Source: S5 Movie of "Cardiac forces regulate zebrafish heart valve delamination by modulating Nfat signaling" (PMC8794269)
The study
The authors image the hearts of living zebrafish embryos, both beating and stopped, to follow how the superior atrioventricular (AV) valve takes shape, and test what mechanical forces from heartbeat and blood flow do in it.

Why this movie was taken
It is part of the basic description of valve formation, in an embryo with no flow manipulation or inhibitor described. In Tg(fli1a:gal4ff;UAS:EGFP-CAAX), endocardial cell membranes are green. BODIPY TR Ceramide (magenta) counterstains blood plasma, cardiac jelly and pericardial fluid. Single panel, one z-slice of the beating heart, spinning-disk microscope; such hearts were filmed at 100 frames per second. Ventricle left, atrium right; the AV canal joins them. The movie steps through consecutive developmental time points, with the printed clock running from 80 to 82.5 hours postfertilization (hpf). The interval between time points and the playback speed are not stated. Scale bar 100 µm. The authors added a cyan arrowhead in some frames.

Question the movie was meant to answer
Does the arrangement or motion of the tissue at the superior AV valve change over these hours, and if so how and when?

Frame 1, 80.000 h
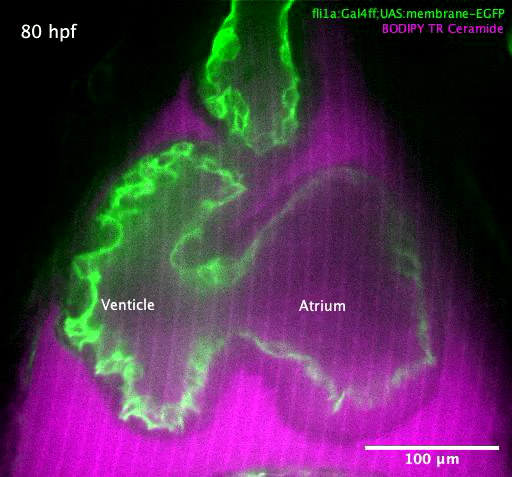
The embryonic heart pumps blood from the atrium through the AV canal into the ventricle and on into the outflow tract, whose labelled wall is cut just above the ventricle. Each chamber is a myocardial tube lined by endocardium, with cardiac jelly between the layers in places. At the canal, endocardial cells on the superior wall must build a leaflet that seals against backflow while being stretched and sheared with every beat. In zebrafish generally, some of these cells move into the jelly and form a second layer before a free leaflet appears (PMC13025464). The movie probes whether this tissue's arrangement or motion changes within a few hours.

At 80 hpf the superior cushion is already more than a simple lining. Membrane EGFP marks a thick clump of endocardial cells at the canal, continuous with the thin atrial endocardium on one side. On the other, a thin endocardial sheet curves around the infolded canal wall and runs back as the ventricular lining. The weakly labelled tissue inside that fold is probably mostly canal myocardium, with little jelly. No freely hanging leaflet is evident in this slice. The opposite, inferior wall is thinly lined, and the canal gapes by roughly 35 µm. With the atrium well filled, the heart may be between contractions, but one frame cannot fix the phase or show how the cushion moves.

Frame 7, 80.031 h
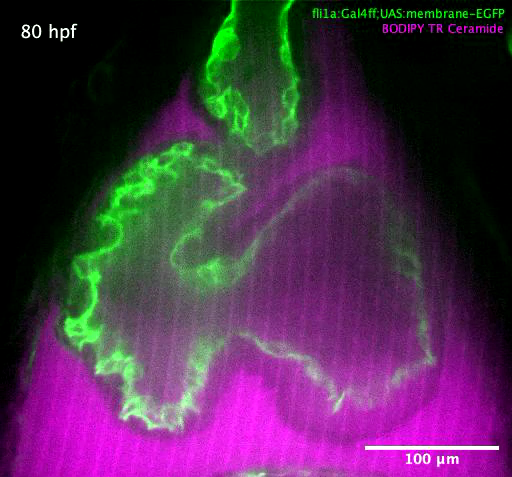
The heart shows no change here: the atrial and ventricular walls, the open AV canal and the superior cushion all keep exactly the same outline. Hearts in this study's other recordings beat three to four times a second, so this stillness is almost certainly a single moment of the cycle held while the chambers are labelled. It is not evidence of a pause in the heartbeat or of a stable, motionless valve. The printed clock also still reads 80 hpf.

The held moment therefore serves as the anatomical starting point. The superior endocardium is a thick clump of cells at the canal joined to a thin sheet curving toward the ventricle. How this tissue swings, deforms or meets the inferior wall can be judged only once the beat is shown.

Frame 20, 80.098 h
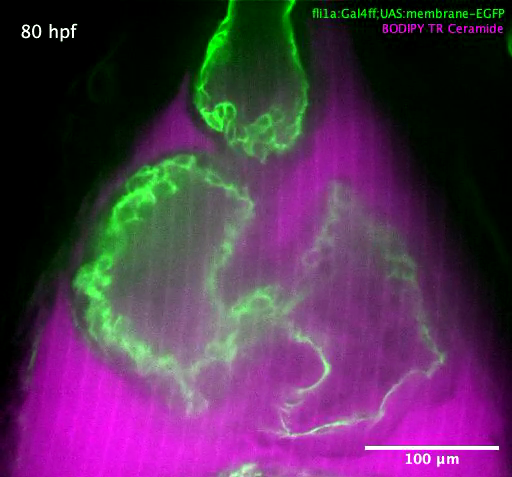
The heart runs through atrial contraction and into ventricular ejection, which shows that the held moment lay at the very start of atrial contraction, with the canal just opened. The atrium squeezes first: its roof drops and its slack endocardium folds as the myocardium shortens. Blood pushed through the AV canal smooths the crumpled ventricular lining. The ventricle then contracts, its endocardium bunching again as the outflow tract widens with ejected blood.

The superior cushion moves toward the atrium and the inferior wall throughout atrial emptying, but the canal stays open for most of that time. The gap closes at the end of atrial contraction, with the ventricle full and the outflow tract not yet distended. The cushion then stays on the inferior endocardium through early ejection, probably limiting backflow, although one slice cannot prove a complete seal. The clump also changes from rounded to elongated, with a weakly labelled interior, and still moves as one attached mass rather than a free flap. Canal wall motion could bring the surfaces together before rising ventricular pressure presses them shut. This is deformation within a single beat, with the clock still at 80 hpf, not developmental remodelling.

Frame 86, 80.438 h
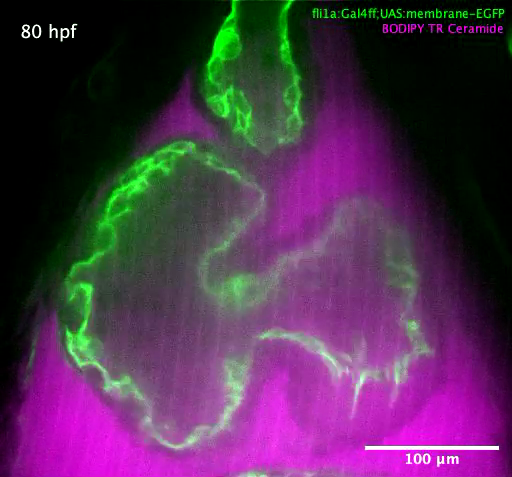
The superior cushion works as a reversible plug, resting against the inferior wall through ventricular ejection and coming off it as atrial contraction begins. While the ventricle squeezes down, the cushion stays wedged in the canal, elongated and with a weakly labelled interior. The outflow tract begins to narrow before the ventricle has finished shrinking, probably recoiling as ejection slows. As the ventricle relaxes, the cushion rounds up while still near the inferior endocardium. The atrium then contracts: its roof drops, its floor rises, and the cushion swings into the ventricle, leaving a wide gap. Inflowing blood expands the ventricle and flattens its folded lining, while the shortening atrial floor throws its endocardium into spikes that probably are folds or attachments to the myocardium.

The gap closes again as atrial contraction ends, so closure belongs to the switch to ventricular contraction. Over repeated beats the cushion returns to nearly the same closed shape, still as one attached mass. The clock still reads 80 hpf, so no remodelling is shown.

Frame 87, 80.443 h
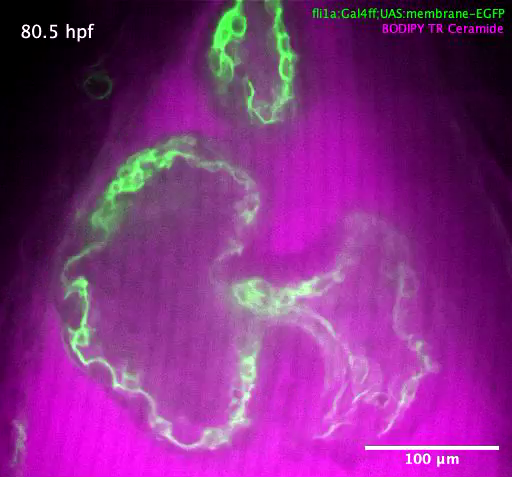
The record has jumped to a new developmental time point, 80.5 hpf by the clock, and it opens at a different moment of the beat, so differences from the last frame mix cardiac phase with any growth. The atrium is strongly contracted, with its endocardium crumpled into folds as the myocardium shortens, while the ventricle is still full. The superior cushion already rests on or very near the inferior canal wall, and the outflow tract is narrow. This is probably the handover from atrial to ventricular contraction, consistent with closure beginning before the ventricle visibly shrinks.

The cushion shows a rounded cell cluster at its ventricular end and a strand of labelled cells trailing along the superior atrial side. A thin endocardial sheet still joins it to the ventricular wall, lining the infolded canal wall between the chambers. The strand could reflect cells being rearranged, but atrial shortening or a slightly different slice could equally explain it. No free leaflet is visible, so remodelling has to be judged at matched phases.

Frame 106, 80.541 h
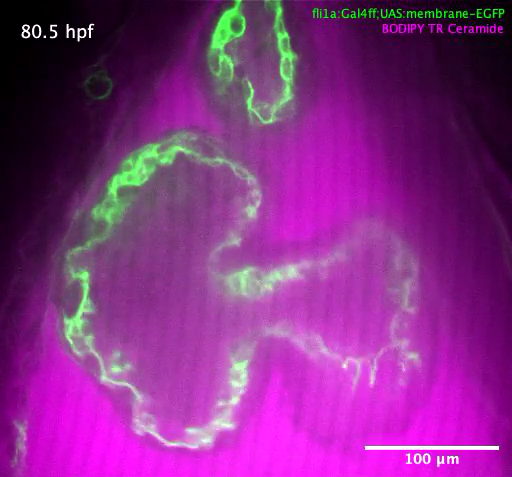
The superior cushion closes the AV canal throughout ventricular ejection at 80.5 hpf, then reopens it as the atrium contracts, so this interval spans nearly one beat. As the ventricle shrinks and the outflow tract swells, the cushion's rounded cell cluster shifts toward the atrium but stays against the inferior wall, probably pressed there by ventricular pressure. The refilling atrium stretches its crumpled lining smooth. The canal then opens quickly while the ventricular lining is still bunched. The cluster flattens and swings into the ventricle, and atrial blood fills that chamber.

The strand on the superior atrial side thins as the atrium fills and thickens when it contracts, so atrial shortening explains much of what I had thought might be cell rearrangement. Compared with ejection at 80 hpf, the closed cushion looks rounder and more compact. Its bright cells sit beside a small, weakly labelled, membrane-bounded hollow on the atrial side, probably the interior of a cell or a gap within the cluster, and the ventricular sheet runs straight into the cluster with no separate layer. A weakly labelled interior was also present at 80 hpf, so the difference may come from a shifted slice. The cushion remains one attached mass, with no free leaflet.

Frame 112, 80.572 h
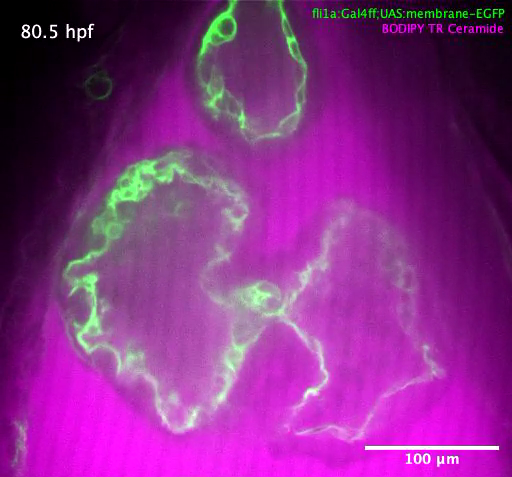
The heart passes from atrial emptying into ventricular ejection, and the superior cushion closes the canal before blood visibly leaves. The cluster swings toward the atrium and the inferior wall, reaching contact while the ventricle is still nearly full and the outflow tract narrow. This supports the earlier hint that closure precedes ejection; atrial relaxation, narrowing of the canal wall or an early rise in ventricular pressure could each drive it. Only then does the outflow tract balloon, stretching its endocardium thin, as the ventricle shrinks and its lining bunches.

As the atrium relaxes, its floor endocardium unfurls: the spikes lengthen and give way to a continuous lining, so many were probably folds rather than fixed attachments. The superior strand thins too, again following atrial stretch.

The closed cushion returns to the rounded form of the previous 80.5 hpf beat, with bright cells beside a small hollow. That shape is therefore reproducible here, though a shifted slice remains possible, and no free leaflet is visible.

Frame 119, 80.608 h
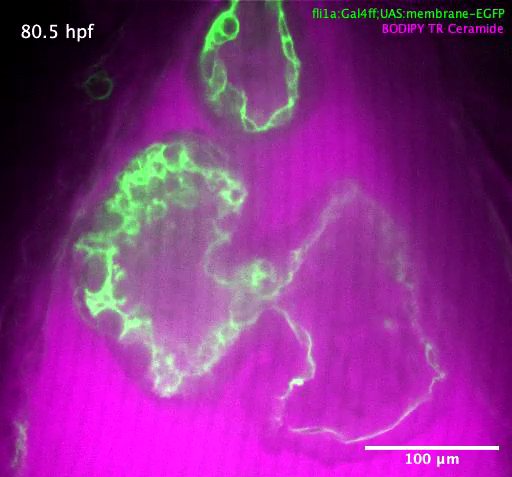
The heart is in late ventricular ejection, and the superior cushion keeps the AV canal closed. The ventricle is still shrinking, with its apex drawn up and its lining bunching so that more endocardial cells crowd into the lumen. The outflow tract, however, has already begun to narrow. Ejection is probably slowing, letting the stretched tract recoil and pass blood onward, although heart motion through the slice could contribute.

The atrium refills behind the closed canal. Its roof rises and its floor endocardium changes from kinked to a smooth curve, while the superior strand thins further, as expected from atrial stretch.

The cushion's cell cluster rides with the canal wall, becoming slightly rounder but staying against the inferior endocardium. The thin sheet on its ventricular side keeps bulging into the ventricle, as expected of endocardium lining an infolded muscular canal wall. The tissue behind it holds little ceramide, so it is probably canal myocardium more than jelly. No free leaflet or lasting rearrangement appears.

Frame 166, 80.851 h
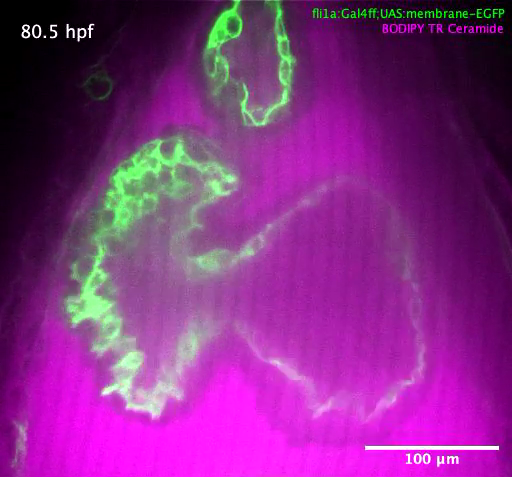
The superior cushion repeats its close-and-open cycle, and the interval ends just after the AV canal reopens at the start of another atrial contraction. The canal is closed for more than half of the beat, from before ejection until ventricular relaxation begins. Opening is much quicker: while the atrium is at its fullest, with its floor stretched smooth, the cushion still lies near the inferior endocardium. Almost at once it swings into the ventricle as the atrial floor starts to wrinkle. The ventricular apex has dropped but its lining remains bunched, so falling ventricular pressure and rising atrial pressure probably act together.

As it opens, the rounded cell cluster flattens into line with the superior strand, then rounds up again at the next closure. Its roundness thus depends strongly on phase, and no lasting rearrangement or free leaflet is seen.

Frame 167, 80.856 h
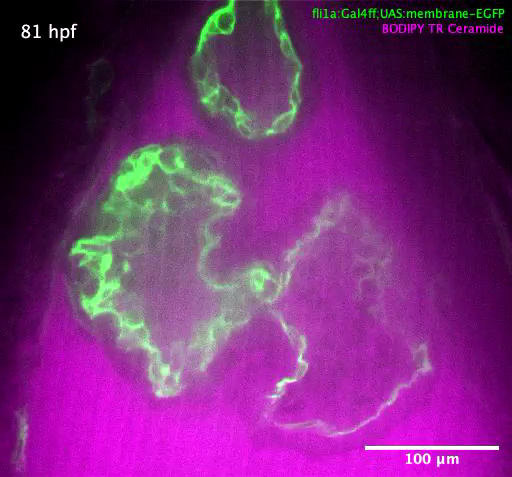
The record moves to the next developmental time point, 81 hpf, and opens well into ventricular ejection. The outflow tract is distended, the ventricle has already emptied most of the way and its lining is bunched, and the atrium is refilling with its endocardium still partly folded. The contrast with the open, flattened cushion of the last frame is therefore mostly cardiac phase.

The superior cushion closes the canal as a compact knot at its atrial end. A brightly outlined cell or small cell group sits beside a weakly labelled, membrane-bounded space on its atrial side, and the atrial endocardium bends sharply down to the inferior wall. On the ventricular side, a long thin sheet curves back to the ventricular wall and still runs straight into the knot. The cushion looked much the same at this phase at 80.5 hpf, with the same hollow, so no clear rearrangement has occurred in half an hour. No free leaflet is evident.

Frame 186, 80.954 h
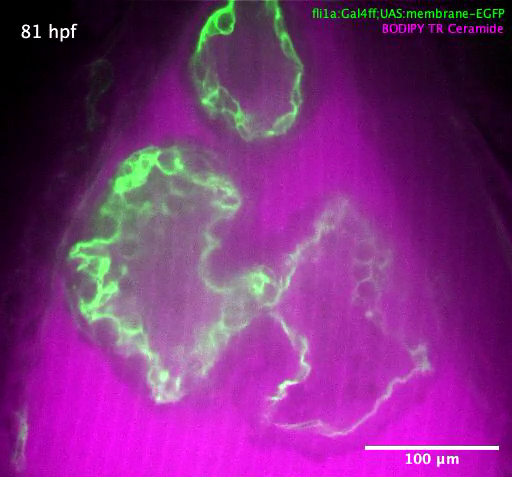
The superior cushion completes roughly one full beat at 81 hpf, and its compact closed form comes back, so that shape is a reproducible part of the cycle at this time point. It stays in the canal as the ventricle empties and the atrium stretches full. Atrial contraction then opens a wide passage, with the cushion's cells flattened along the superior wall and the inferior endocardium pulled away. Before the outflow tract distends, the cushion rounds up and shuts the canal, again preceding visible ejection.

At first closure the cluster is broad. As the ventricle ejects, it shrinks to the small bright group beside a weakly labelled space, probably through compression, rotation or motion through the slice. That space, on the atrial side of the bright cells, is a phase-dependent feature already present at 80.5 hpf rather than a new layer. The thin ventricular sheet remains joined to the cluster throughout, so no free leaflet is evident.

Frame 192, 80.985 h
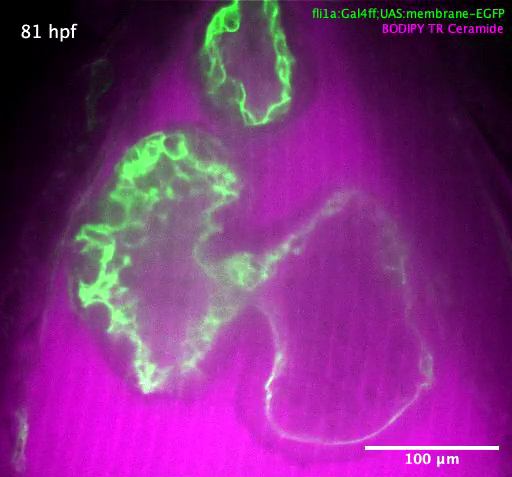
The heart is in late ventricular ejection, and the superior cushion stays lodged in the AV canal while the atrium refills behind it. The ventricle draws in and crowds more endocardial cells into its lumen. The outflow tract steadily narrows, probably recoiling as ejection slows. Atrial relaxation and filling unfold the stepped floor endocardium into a smooth curve, and the folded far wall straightens.

The cushion changes mostly near the end. Its small bright cell group beside a weakly labelled space first persists, then becomes a broad, cell-filled cluster shifted toward the ventricle and in line with the superior atrial strand. Easing compression, rotation, or motion through the slice could cause this. The compact form therefore does not last through closure. Contact with the inferior endocardium becomes less distinct, perhaps as the seal starts to loosen, but no clear opening or free leaflet is visible.

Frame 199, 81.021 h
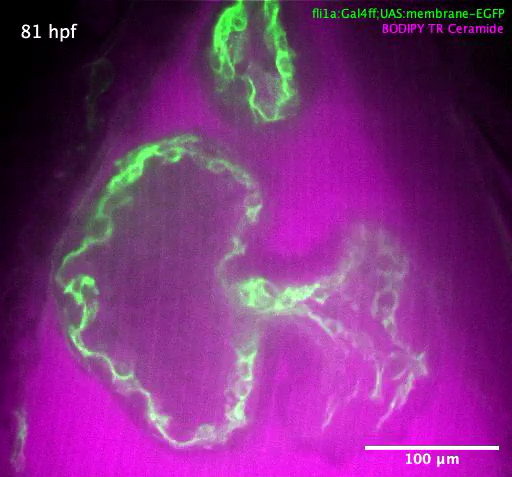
The heart completes atrial emptying and ventricular filling, taking the superior cushion from closed through open to closed again. The loosening seal I suspected now gives way: the atrial floor starts to wrinkle while the cushion is still near the inferior wall, then the canal opens widely. The ventricular lining is still bunched at that moment, so atrial contraction probably helps push the canal open. Inflow then smooths the ventricular lining into a thin layer.

Closure comes with the ventricle at its fullest and the outflow tract narrow. The cushion descends while the inferior wall rises to meet it, favouring active or passive narrowing of the canal as a contributor, without excluding early ventricular pressure.

The cushion seals along its atrial side, while its bright, multicellular end projects into the ventricle. That end remains joined to the ventricular wall by the thin curved sheet, so it is not a free leaflet. Its return to a broad, cell-filled form at first closure matches the previous beat and shows no lasting rearrangement at 81 hpf.

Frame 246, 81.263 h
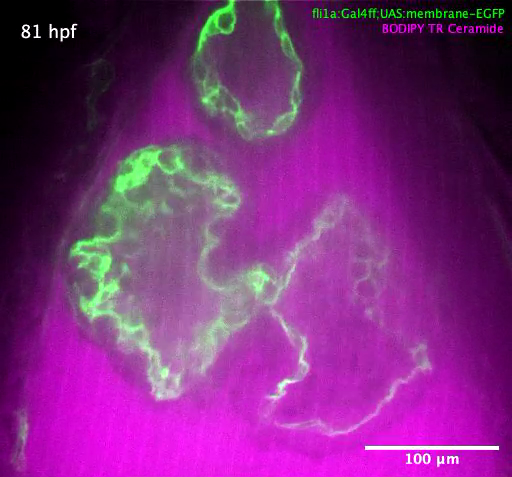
The heart runs through more than two beats at 81 hpf and stops in ventricular ejection. The cushion returns to nearly the same form at matching phases, so the beat is highly reproducible and no lasting rearrangement shows. Opening is abrupt: the cushion leaves the inferior wall while the ventricular lining is still bunched, and the ventricle then fills.

As the atrium finishes contracting, the cushion's cells gather into a rounded cluster beside a thickened superior strand while the canal is still open. Rounding therefore begins before contact, so atrial and canal shortening probably bunch the tissue, rather than pressure against the opposite wall alone. Ejection then turns the cluster toward the atrium and narrows it to the bright cell group beside a weakly labelled space on its atrial side.

Meanwhile the thin ventricular sheet changes from kinked to smoothly bulging. The tissue behind it merges outward with the bright pericardial fluid of the AV groove, so the bulge probably reflects infolding of the whole canal wall. The sheet still runs directly into the cell cluster, with no gap between cells and wall.

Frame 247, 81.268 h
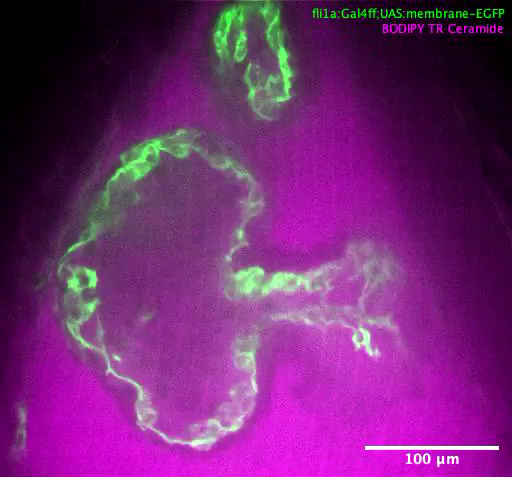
The record cuts to another beat, probably at the next developmental time point, although no clock is printed on this frame. The heart jumps from ventricular ejection to the end of atrial contraction. The atrium is squeezed almost flat, the ventricle is full with its endocardium stretched thin, and the outflow tract has narrowed. Most of the contrast with the last frame is therefore cardiac phase.

The superior cushion has not yet sealed: a channel of roughly 15 µm remains above the inferior endocardium. Its brightly labelled cells form a thick row along the superior canal wall, ending in a rounded cluster with a faint membrane-bounded bulge facing the ventricle. This resembles the rounded cluster and thickened strand at the same phase at 81 hpf, and atrial shortening probably again bunches the cells. The longer, lobed row could mean that more cells have gathered there, but a shifted slice could look the same. A thin, kinked sheet still ties the cluster to the ventricular wall, so no free leaflet is evident.

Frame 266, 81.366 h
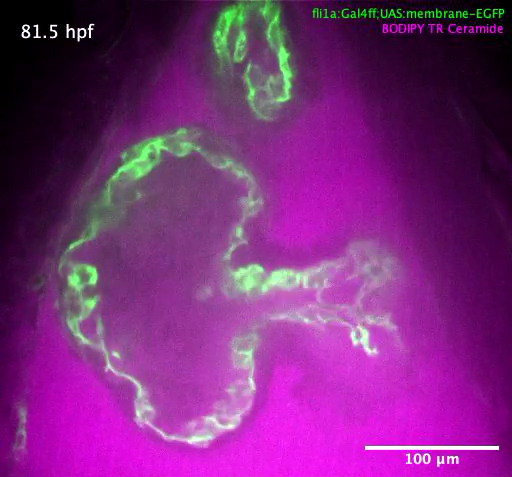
The heart completes roughly one beat at 81.5 hpf, which the clock now confirms as a new time point, and the superior cushion's end-of-filling form comes back almost unchanged. The lobed row of cells is therefore reproducible, though a shifted slice could still explain its difference from 81 hpf.

The cushion meets the inferior wall while the ventricle is nearly full, then stays wedged there through ejection as the atrium refills. The canal reopens quickly, with the ventricular lining still bunched and the atrium well filled.

During ejection the tissue begins to look split. The bright cells form a narrower band on the atrial side, a thin arc of endocardium still lines the canal wall above, and a weakly labelled space separates the two on the ventricular side, where the authors place their arrowhead. At 80.5 and 81 hpf the ventricular sheet ran straight into the cells, and the only hollow lay on their atrial side, so this space is new. In other recordings from the study the same arrowhead marks where the valve's tissue layers separate, so this is probably the start of delamination, the release of a leaflet from the wall. The space disappears when the cushion flattens at opening, so it shows only under ventricular pressure, and no freely moving flap is visible yet.

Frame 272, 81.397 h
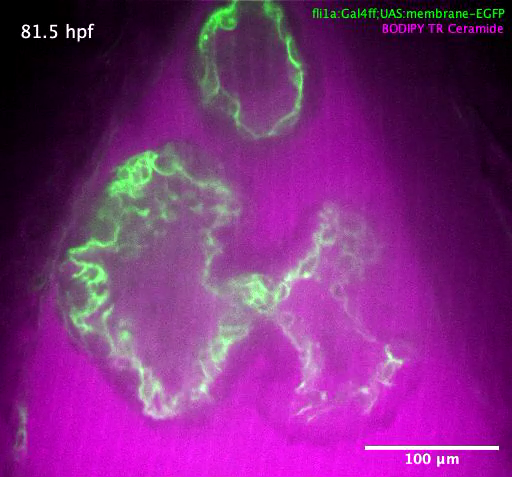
The superior cushion closes the AV canal and the heart moves into ventricular ejection. The inferior endocardium meets the cushion's atrial side first, while the ventricle is still full and the outflow tract narrow. Only afterwards does the tract balloon as ventricular pressure drives blood out. A labelled cell appears inside the tract for a moment, probably carried by that flow. The ventricle shrinks more gradually, folding its endocardium and bringing patches, probably lining over trabeculae, into the slice.

As the atrium relaxes and unfolds, the long row of superior cells parts into a compact cluster and a strand of small, outlined cells. The row is therefore largely bunching by atrial shortening, which weakens my suggestion that more cells have gathered there.

The ventricular-side weakly labelled region emerges gradually as the bright cells shift toward the atrium, so ejection exposes or shapes it. The faint bulge I described now looks separate from the cluster. It lingers through closure and then fades, so it may be a slow blood cell or out-of-slice cushion tissue. No free leaflet is visible.

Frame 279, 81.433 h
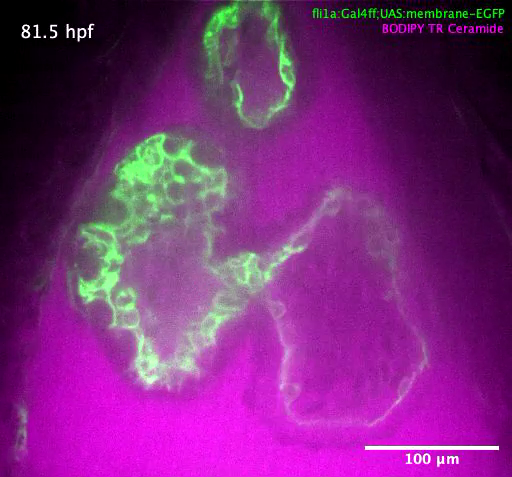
The heart is in late ventricular ejection at 81.5 hpf, and the superior cushion holds the AV canal closed as the atrium refills. The ventricle shortens and its patches of endocardium draw together into a network around weakly labelled cores, which supports my reading of lining wrapped over myocardial trabeculae. The outflow tract steadily narrows, again before clear ventricular relaxation. Filling stretches the atrial endocardium from folds into a thin sheet with scattered bulges, probably cell bodies, and the superior strand thins with it.

The cushion's bright cells stay at its atrial side, while the weakly labelled space between them and the canal wall lining returns on the ventricular side, where the authors' arrowhead reappears. The space recurs at the same phase of successive beats, so a passing blood cell does not explain it. Its ceramide signal resembles the plasma in the ventricle and exceeds that of the canal wall, so it probably is a cleft filled with ventricular blood plasma, made hazy by membranes just out of focus. Ventricular pressure probably pushes into this cleft and spreads the layers. Late on, the cells broaden toward the ventricle and the cleft shrinks, perhaps as that pressure eases. No opening of the canal is visible.

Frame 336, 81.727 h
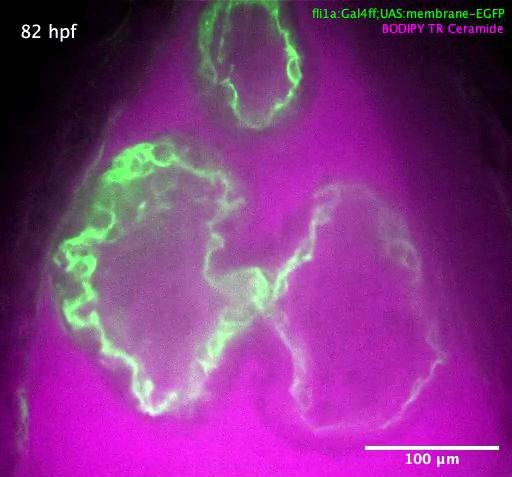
The superior cushion cycles through its remaining 81.5 hpf beats unchanged, and the record then moves to 82 hpf, following atrial emptying through closure into ventricular ejection. At 81.5 hpf the arrowhead again marks the cleft between the bright cells and the canal wall lining in late ejection. The cleft then shrinks before opening, so its exposure still depends on phase.

At 82 hpf the bright cells carry a faint rim toward the ventricle while the canal is open, possibly leaflet tissue out of the slice. After contact, which again precedes the outflow tract's ballooning, these cells form a band on the atrial side. The wall lining arches away from them, leaving a larger and smoother space that is already prominent by early ejection, where at 81.5 hpf it showed only later. This suggests that the split between cell layer and wall has widened, so the superior valve is probably delaminating. A shifted slice could still exaggerate the change. The thin sheet joined to the ventricular wall now looks like the lining left on the canal wall, with the cell band hanging from its atrial end.

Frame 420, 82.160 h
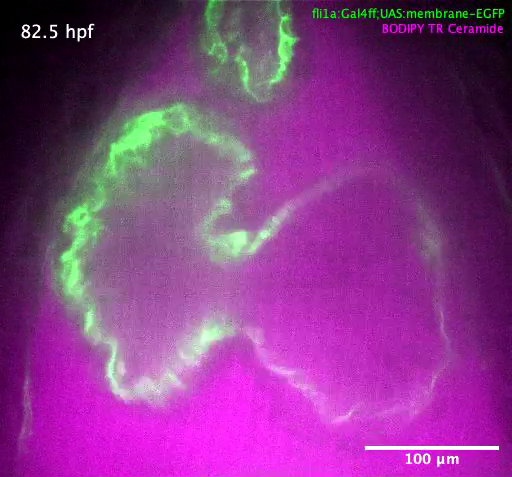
The superior valve repeats the same beat about four more times at 82 hpf and then appears at 82.5 hpf with its layers more clearly apart. At 82 hpf the arrowhead returns in late ejection of every beat, at the ventricular mouth of the space between the atrial-side cell band and the arched wall lining. The recurrence makes a chance view of one beat unlikely.

In the first 82.5 hpf beat, the bright cells thin during ejection from a block into a curved crescent about 9 µm thick on the atrial side. The wall lining runs above a broad space whose ceramide level matches ventricular plasma, and the arrowhead again sits at its mouth. The crescent is probably the newly split leaflet, hanging from the atrial end of the canal wall and bowed by ventricular pressure. At 81 and 81.5 hpf the bright cells broadened late in closure, whereas here the crescent persists until just before opening.

The canal then opens abruptly with the atrium well filled and the ventricular lining still bunched. The leaflet folds back against the wall as a compact cluster and the space empties, so the split is visible only while the canal is closed. A smooth, labelled cell drifting in the ventricle early in ejection is probably a blood cell.

